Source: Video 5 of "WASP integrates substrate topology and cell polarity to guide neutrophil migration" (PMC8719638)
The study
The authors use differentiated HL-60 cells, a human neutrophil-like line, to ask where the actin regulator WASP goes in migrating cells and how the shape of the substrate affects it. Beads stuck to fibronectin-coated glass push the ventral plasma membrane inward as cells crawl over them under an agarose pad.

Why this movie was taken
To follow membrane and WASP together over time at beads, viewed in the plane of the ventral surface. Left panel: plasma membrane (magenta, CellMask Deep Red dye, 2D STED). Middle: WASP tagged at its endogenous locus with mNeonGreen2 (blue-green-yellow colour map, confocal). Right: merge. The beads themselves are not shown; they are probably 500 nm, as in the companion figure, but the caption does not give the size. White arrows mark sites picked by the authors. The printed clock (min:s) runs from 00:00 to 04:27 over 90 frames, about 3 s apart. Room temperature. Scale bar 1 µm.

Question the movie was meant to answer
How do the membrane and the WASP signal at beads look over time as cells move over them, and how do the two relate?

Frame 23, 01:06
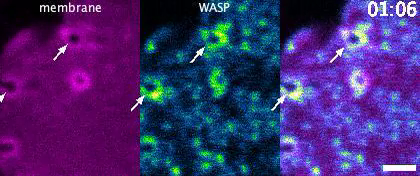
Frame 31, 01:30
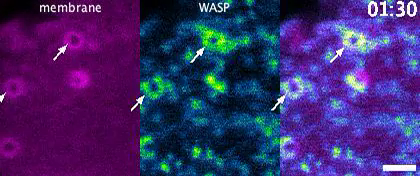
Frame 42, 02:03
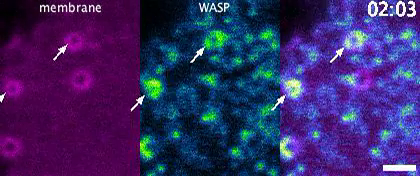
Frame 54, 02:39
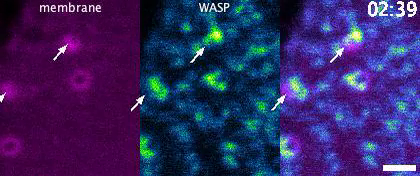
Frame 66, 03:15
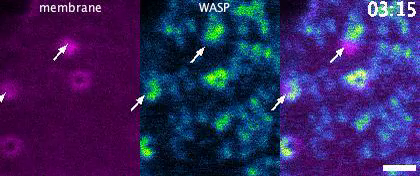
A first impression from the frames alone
Ordered change at two pockets: WASP ring, WASP cap over the core, membrane collapse, then one-sided WASP. Seen: at the far-margin pocket WASP goes from a ring to a cluster over the core by 02:00-02:03, and the membrane ring becomes a spot by 02:15-02:21. At the upper pocket WASP covers the core by 02:09-02:15 and the ring becomes a spot by 02:24-02:27. WASP then sits on one side of each spot. The membrane spot persists for the rest of the movie. Inference: WASP over the core before collapse suggests assembly at the dome or a narrowing neck that changes the invagination's shape. It could represent a stalled pinching or a tubule pushed over sideways.

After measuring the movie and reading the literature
Membrane pockets close as WASP gathers at necks
In both pockets marked by the authors (2 of 4 visible in one cell) the open ring of membrane closes to a lasting spot while WASP turns from a ring into a patch beside it, which is what the authors say this movie shows; whether WASP moves first cannot be decided here.

What cannot be tested comes first: this movie has no bead channel, no depth and no scission marker. Cause, neck position and pinching off are therefore beyond it.

A cell crawling over a bead drapes its membrane over it as an open pocket, seen from below as a ring, and may then draw the membrane in beneath the bead. The first reader saw, at the two arrowed pockets, WASP go from ring to patch, the membrane ring become a spot, and WASP end up on one side.

That happens in 2 of 2 arrowed pockets, chosen by the authors, out of 4 visible in one cell. The upper membrane hole falls from 1.09 to 0.01 and the far-margin hole from 0.63 to 0.01 by frame 49, against a background of 0.06; the lower pocket stays open, so neither focus nor bleaching explains it. WASP then sits about 236 and 139 nm from the membrane spot. The membrane centroid shifts 110-141 nm while the two other rings move about 20 nm, and the drawn arrows bias this by under 5 nm. A bead shift is unlikely but not excluded.

The order is undecided. In the displayed images the WASP hole disappears first in 2 of 2, by two and five frames. But WASP is confocal and the membrane STED, and a shrinking ring fills in sooner in the blurrier channel. Blurring the membrane by 2 pixels removes the lead and by 2.8 reverses it; 1.5 leaves it. The 2.8 value comes from resolutions measured for 3D STED, while this movie is 2D STED. Half-times are mixed and cross-correlation leans to WASP first at the upper and central pockets. Two events cannot settle it.

The paper states the sequence. The Video 5 caption describes a hole becoming a closed neck with WASP moving there "at the same time". Figure 3 C-F shows and models it, and Figure S5 B shows WASP lost while geometry is kept. Figure 3 D reports more WASP on closing; I did not clearly see that rise here. One-sided N-WASP at stalled clathrin sites, and asymmetric closing, are published for clathrin pits.

One side point is 1 of 4 pockets: the central, unarrowed one fills after a WASP peak, reopens by frame 42 and fills again after a second WASP rise. I found no mention of reopening in the passages searched, and a passing fold would look the same. Interest is low: the sequence is real, and already the authors' own point.

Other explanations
1) WASP gathers first and drives the shape change. For: WASP hole lost first in 2 of 2 in the displayed data and after mild blur; cross-correlation favours WASP first at the upper and central pockets; WASP build-up precedes both fillings of the central pocket. Against: the lead vanishes at 2 px blur and reverses at 2.8 px; half-times are mixed. Timing undecided; a true WASP lead about 25%. Cause is untested either way.
2) The bead shifted or left the plane. For: membrane centroid moves 110-141 nm in 2 of 2; no bead channel. Against: the other two rings move about 20 nm and filling is gradual. About 10%; not excluded.
3) Focus or bleaching. Against: the lower ring stays open and the central ring reopens while the arrowed ones close. About 3%.
4) Completed scission, or a tubule pushed sideways. For: lasting offset spot. No test possible; under 10%.
5) One-sided WASP is a result of collapse. Against: the open lower ring has WASP about 150 nm to one side, though it is cut by the panel edge, and the open central ring also has one-sided WASP.

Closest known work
Nearest: PMC8719638 (source, opened): same event, movie and arrows; says simultaneous. Left as new: nothing in the sequence; only the caution on timing and one reopening pocket.
PMC9217951 (opened): N-WASP and Arp2/3 on one side of clathrin sites until scission, mostly stalled sites; same one-sidedness and stalling idea, but clathrin pits in stem cells.
PMC10393992 (opened): asymmetric clathrin pit closing needing N-WASP, Arp2/3 and CIP4; different structure and cell type (Cos7). The source paper's abstracted figure title says CIP4 is not required for WASP curvature sensitivity.
PMC8185649 (opened): WAVE complex rings at invagination necks in HL-60 cells; same saddle geometry, different regulator, no closure sequence in the passages read.
PMC6086932 (abstract only): yeast WASP-family ring template at endocytic sites.

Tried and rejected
Against my reading: WASP hole lost first in 2 of 2 raw and at 1.5 px blur; cross-correlation negative at upper and central pockets; total WASP did not clearly rise on closing (far-margin 32.8, 39.6, 34.9, 37.8; upper 50.6, 51.8, 47.5, 38.3 for successive 5-frame bins from frame 33), unlike Fig. 3 D, though one xy plane and bleaching make this weak. My first report said blur fully explained the lead; a check shows that only holds from about 2 px, so I withdraw it.
Rejected: centre/ring ratio about a moving centroid; blurred cross-correlation (far-margin peak at window edge); WASP hole depth at central and lower pockets, where WASP is one-sided; high-gain view (saturated). No repeated frames (minimum difference 10.7). WASP was read from the green channel of its colour map, so intensities are relative.

